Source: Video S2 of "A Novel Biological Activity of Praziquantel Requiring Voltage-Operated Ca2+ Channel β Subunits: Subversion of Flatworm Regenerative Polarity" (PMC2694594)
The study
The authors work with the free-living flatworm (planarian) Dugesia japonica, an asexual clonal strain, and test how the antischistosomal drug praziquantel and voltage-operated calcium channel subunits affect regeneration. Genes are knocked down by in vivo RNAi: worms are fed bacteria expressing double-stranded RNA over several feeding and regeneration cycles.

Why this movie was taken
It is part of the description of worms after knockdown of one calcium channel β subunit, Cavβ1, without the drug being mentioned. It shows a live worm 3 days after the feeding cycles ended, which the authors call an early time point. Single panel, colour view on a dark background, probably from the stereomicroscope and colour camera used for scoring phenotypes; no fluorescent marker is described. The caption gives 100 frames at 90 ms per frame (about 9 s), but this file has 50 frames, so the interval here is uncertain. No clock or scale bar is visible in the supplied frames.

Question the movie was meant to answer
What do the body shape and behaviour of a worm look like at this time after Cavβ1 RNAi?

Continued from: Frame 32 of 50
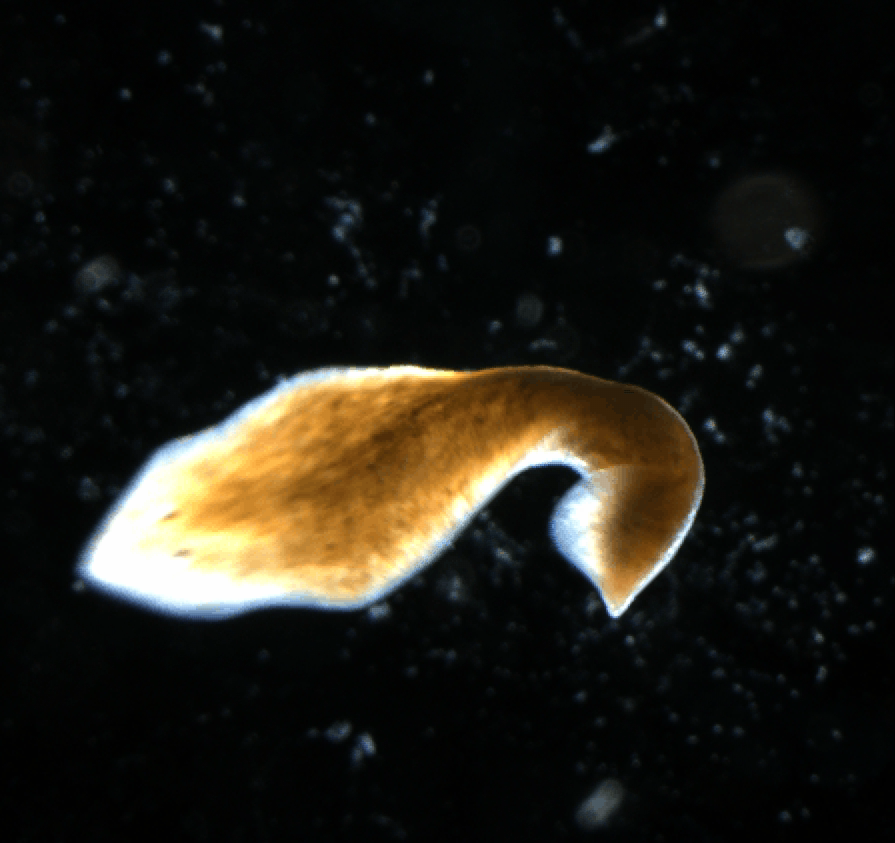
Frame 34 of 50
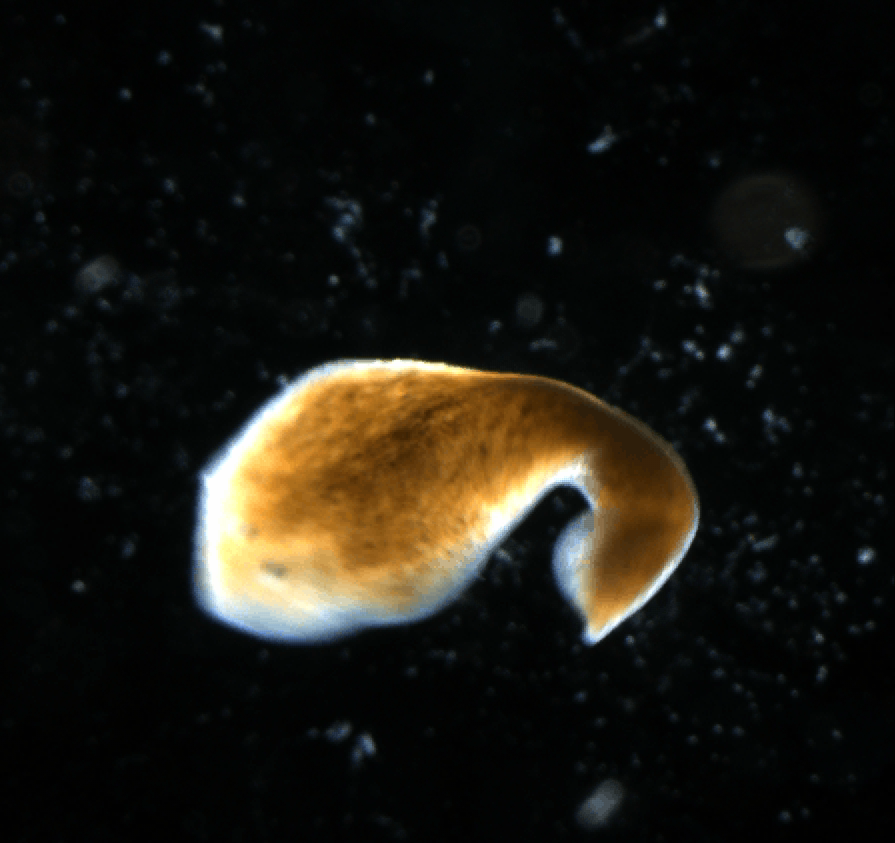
The worm carries on the bilateral anterior contraction: the head retracts toward the trunk at a nearly even pace, and the front half compacts into a broad, rounded mass. Both eyes move back with the head margin, so most of the shortening lies behind them, where longitudinal fibres on both sides are probably still contracting. Pigmented tissue bunches up close behind the head margin, and the trunk widens as its volume is redistributed. The eyes also move apart, by roughly a quarter, so the head itself widens along with the trunk.

The pointed head becomes blunt, so that taper was a passing shape, not a fixed one. The eyes lose contrast, and the concave-side eye is drawn out along the direction of retraction, so fast movement explains much of this blur and it is weak evidence for tilting.

The rear stays hooked and keeps a narrowing strip of its turned-over flap while the tail tip swings slightly headward and the bend sharpens. Anterior shortening therefore proceeds without releasing the posterior torsion. Such strong contraction argues against general muscle weakness, but a disturbed normal planarian can also shorten this way.

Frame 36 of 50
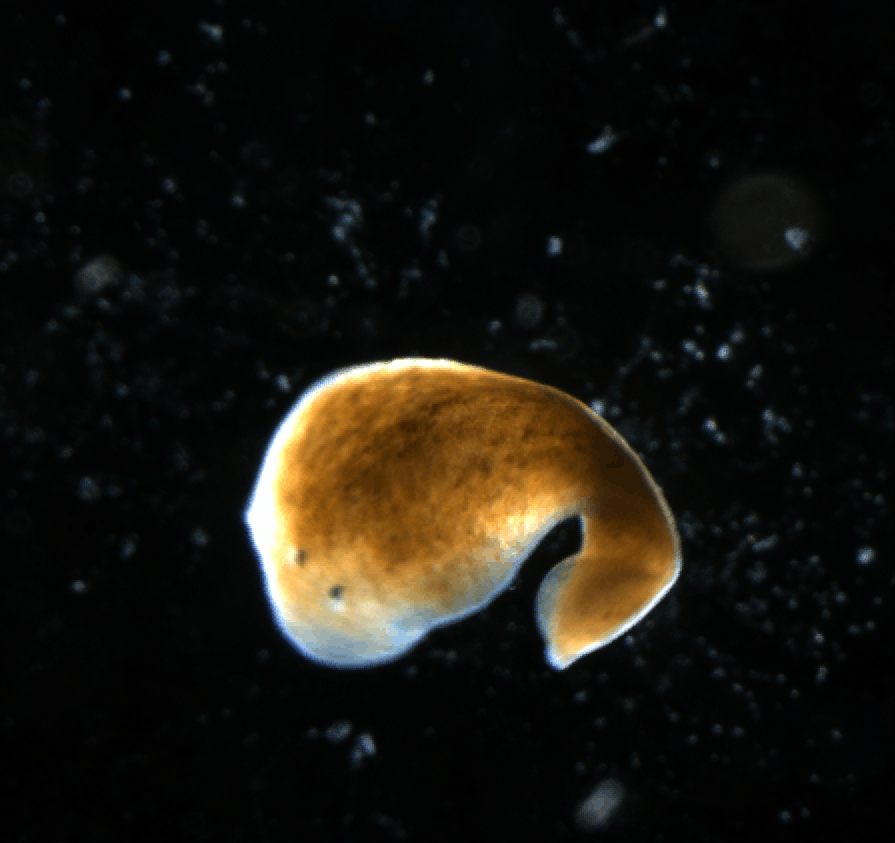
The worm turns its whole-body shortening into a tighter C, bringing head and tail toward each other. The head is drawn back and rotates toward the concave side, fastest at first and then more slowly, while the tail tip moves headward and the gap between them narrows. Longitudinal fibres on the concave side are probably now shortening more than those on the convex side, where the margin rounds into a smooth arc. The anterior trunk stays broad, as expected if its displaced volume is held while it shortens.

A shallow notch now separates the rounded head from the trunk on the concave side, and the opposite auricle region projects as a small point, probably from local head tone. Both eyes sharpen as the head slows, as expected if movement caused their earlier blur.

The pale turned-over flap narrows to a thin margin while a pigmented tail lobe swings into view beyond an oblique crease. The tail is therefore rolling relative to the trunk, and the crease shows that some rear torsion persists through the curl. Forceful bending again argues against weakness, but normal planarians can also curl when disturbed.

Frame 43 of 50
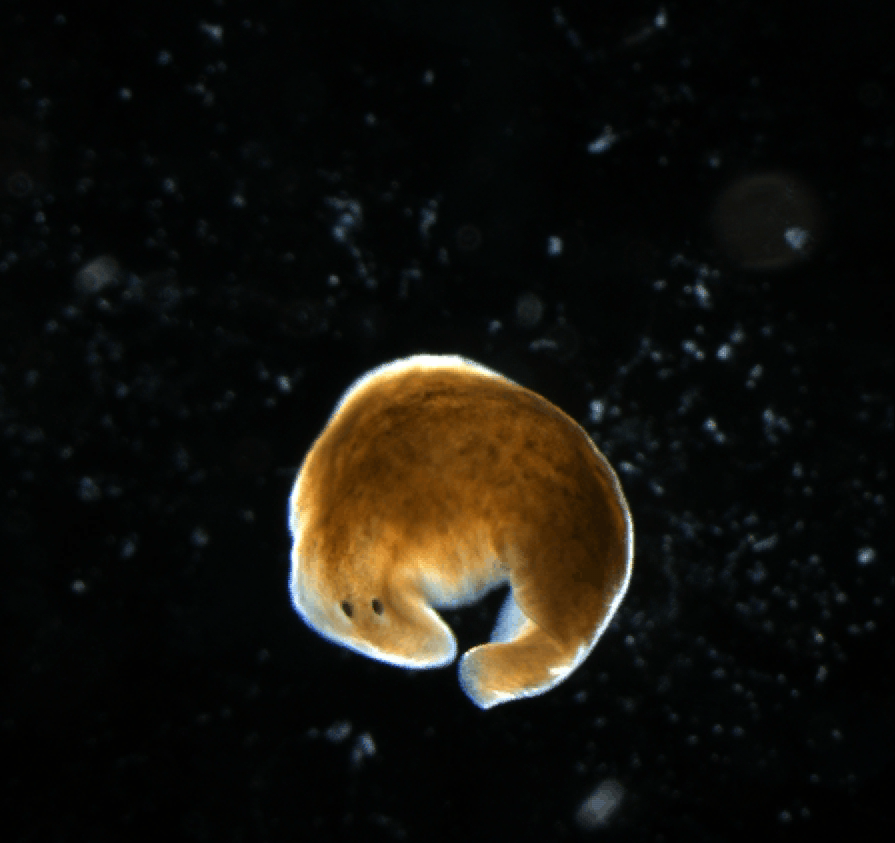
The worm closes its C into an almost complete ring, with the head tip and tail nearly meeting. The trunk compacts fastest at first, then slows; the head hooks inward mainly in the later part. Transverse pleats gather along the concave margin, supporting strong longitudinal-fibre shortening there. The sharp rear bend rounds into the same smooth arc as the front, so contraction now acts together along most of the body; the independence of front and rear noted earlier is not fixed.

The shallow notch deepens into a cleft behind a narrow, inward-pointing head, while the eyes draw steadily closer and become oval. Circular fibres may be squeezing the head, or it may be rolling partly edge-on. The tail still crosses the rear trunk at a crease, with a pale margin exposed inside the ring, so torsion persists there.

Such sustained curling fits excessive muscle drive, but it could also be a defensive posture; without a control, Cavβ1 loss remains only a possible cause.

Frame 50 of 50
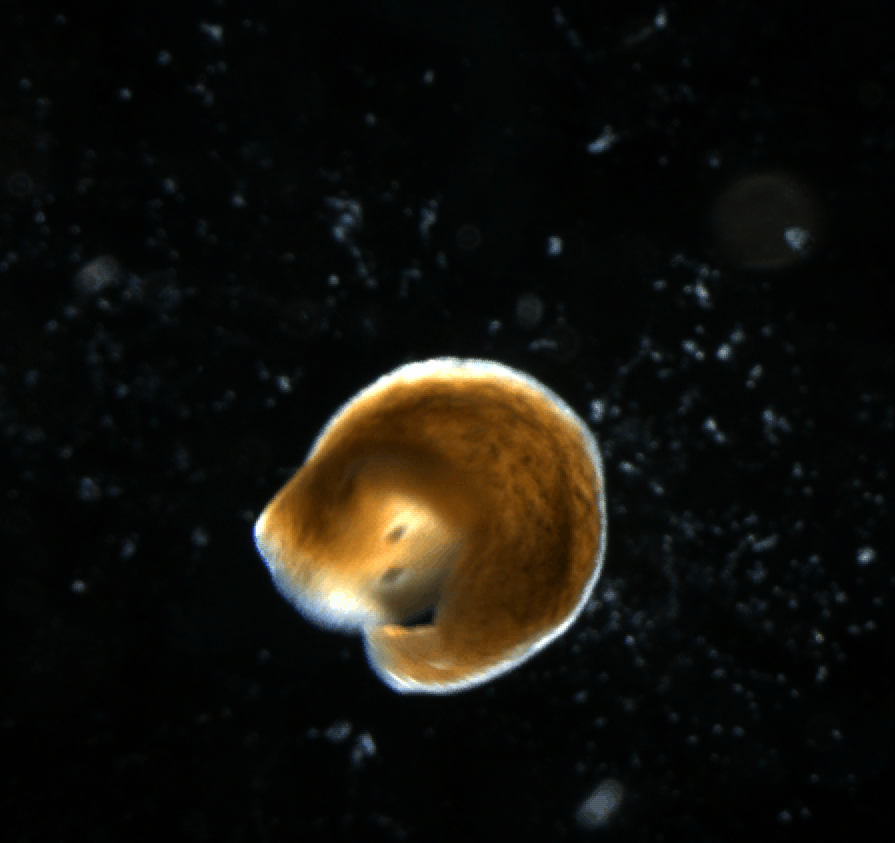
The worm turns its flat ring into a three-dimensional coil by tucking its head into the centre. The head rotates first, its two-eye line turning by roughly a quarter circle, and its tip reaches the inner trunk margin. Longitudinal fibres on the concave side are probably still shortening. In the last steps the head and both eyes lose focus while the pigmented trunk stays sharp, so the head has probably left the focal plane; its direction is unclear, and motion may add blur. Out-of-plane bending requires unequal dorsal and ventral contraction as well as lateral shortening.

After the first step the eyes steadily move apart, so the head narrowing in the last note was reversible, probably from rolling back or relaxing circular tone. The convex side behind the head juts into a point as it folds sharply. The tail slides headward, mostly late, and stays folded.

The movie ends mid-coil: a mobile worm with well-formed eyes repeatedly twists and curls. That fits disturbed neuromuscular control after Cavβ1 RNAi. A Cavβ2-knockdown worm filmed for the same study glides with a smooth, slender outline, but it was filmed later, at 1 week, so a control at this stage is still needed.

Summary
The planarian body wall works as a muscular hydrostat. Longitudinal, circular, diagonal and dorsoventral fibres (PMC4744845) reshape a nearly constant volume, while ventral cilia normally drive gliding. Calcium channels help couple nerve activity to contraction, and Cavβ1 should tune that step. The frame interval is uncertain: the movie spans about 4.5 s at 90 ms per frame, or about 9 s if alternate frames were kept.

The worm begins bent, with its rear twisted (frame 1). It advances slightly, swings its tail outward (frames 5–11), then rolls its rear into a corkscrew while both head margins lift (frames 15–17). The twist partly unrolls into a hook, the head flattens and the worm briefly travels forward (frames 20–23). The anterior then swings sideways (frames 24–30) and shortens into a broad mass (frames 30–34). Finally, the whole body closes into a C and a ring, and the head tucks into the centre (frames 36–50). By then the area it covers has fallen by about a third. Longitudinal fibres on the concave side probably drive the curling, with diagonal fibres adding torsion.

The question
Three days after the feeding cycles, this worm has one head, two well-formed eyes and no obvious gross malformation, but it does not hold a flat, straight gliding posture. It bends, twists, shortens and coils repeatedly. Frames 1, 15–17, 34 and 43–50 show this best. It is neither paralysed nor rigid: frames 20–28 show relaxation, brief travel and a vigorous head swing.

The movie therefore answers the descriptive question clearly for one worm over a few seconds. Companion clips from the same study help: a Cavβ2-knockdown worm at 1 week glides with a smooth, slender outline, while Cavβ1-knockdown worms at 1 week lie curled and almost motionless. This early worm could thus be at a mobile stage before curling becomes fixed, but different worms were filmed. Support for a Cavβ1 effect is still partial: this movie has no control at the same stage, replicate or calcium measurement. A disturbed normal worm may also writhe; control-RNAi D. japonica exposed to an irritant show vigorous head turning and body contortions (PMC6894859).

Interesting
1. The worm's major bends are all concave on the same side, apparently its left if the eyes mark the dorsal surface. Left and right muscle drive may be unequal, or the rear twist may bias bending mechanically. Confidence is high for this clip, low for a general bias. Score bend direction in many knockdown and control worms.

2. The anterior flattens and advances while the rear stays twisted (frames 20–23), yet the whole body later curls together (frames 36–43). Nerve cords may coordinate regions only intermittently. Confidence is moderate for the dissociation, low for the cause. Image muscle calcium along the body, or compare posterior fragments with intact worms.

3. The head slides sideways and the rear seems to lift, so attachment looks loose. Twisting may peel the ventral surface away, or ciliary or adhesive function may be altered. Confidence is low to moderate. Film from the side, image cilia and measure detachment force against controls.

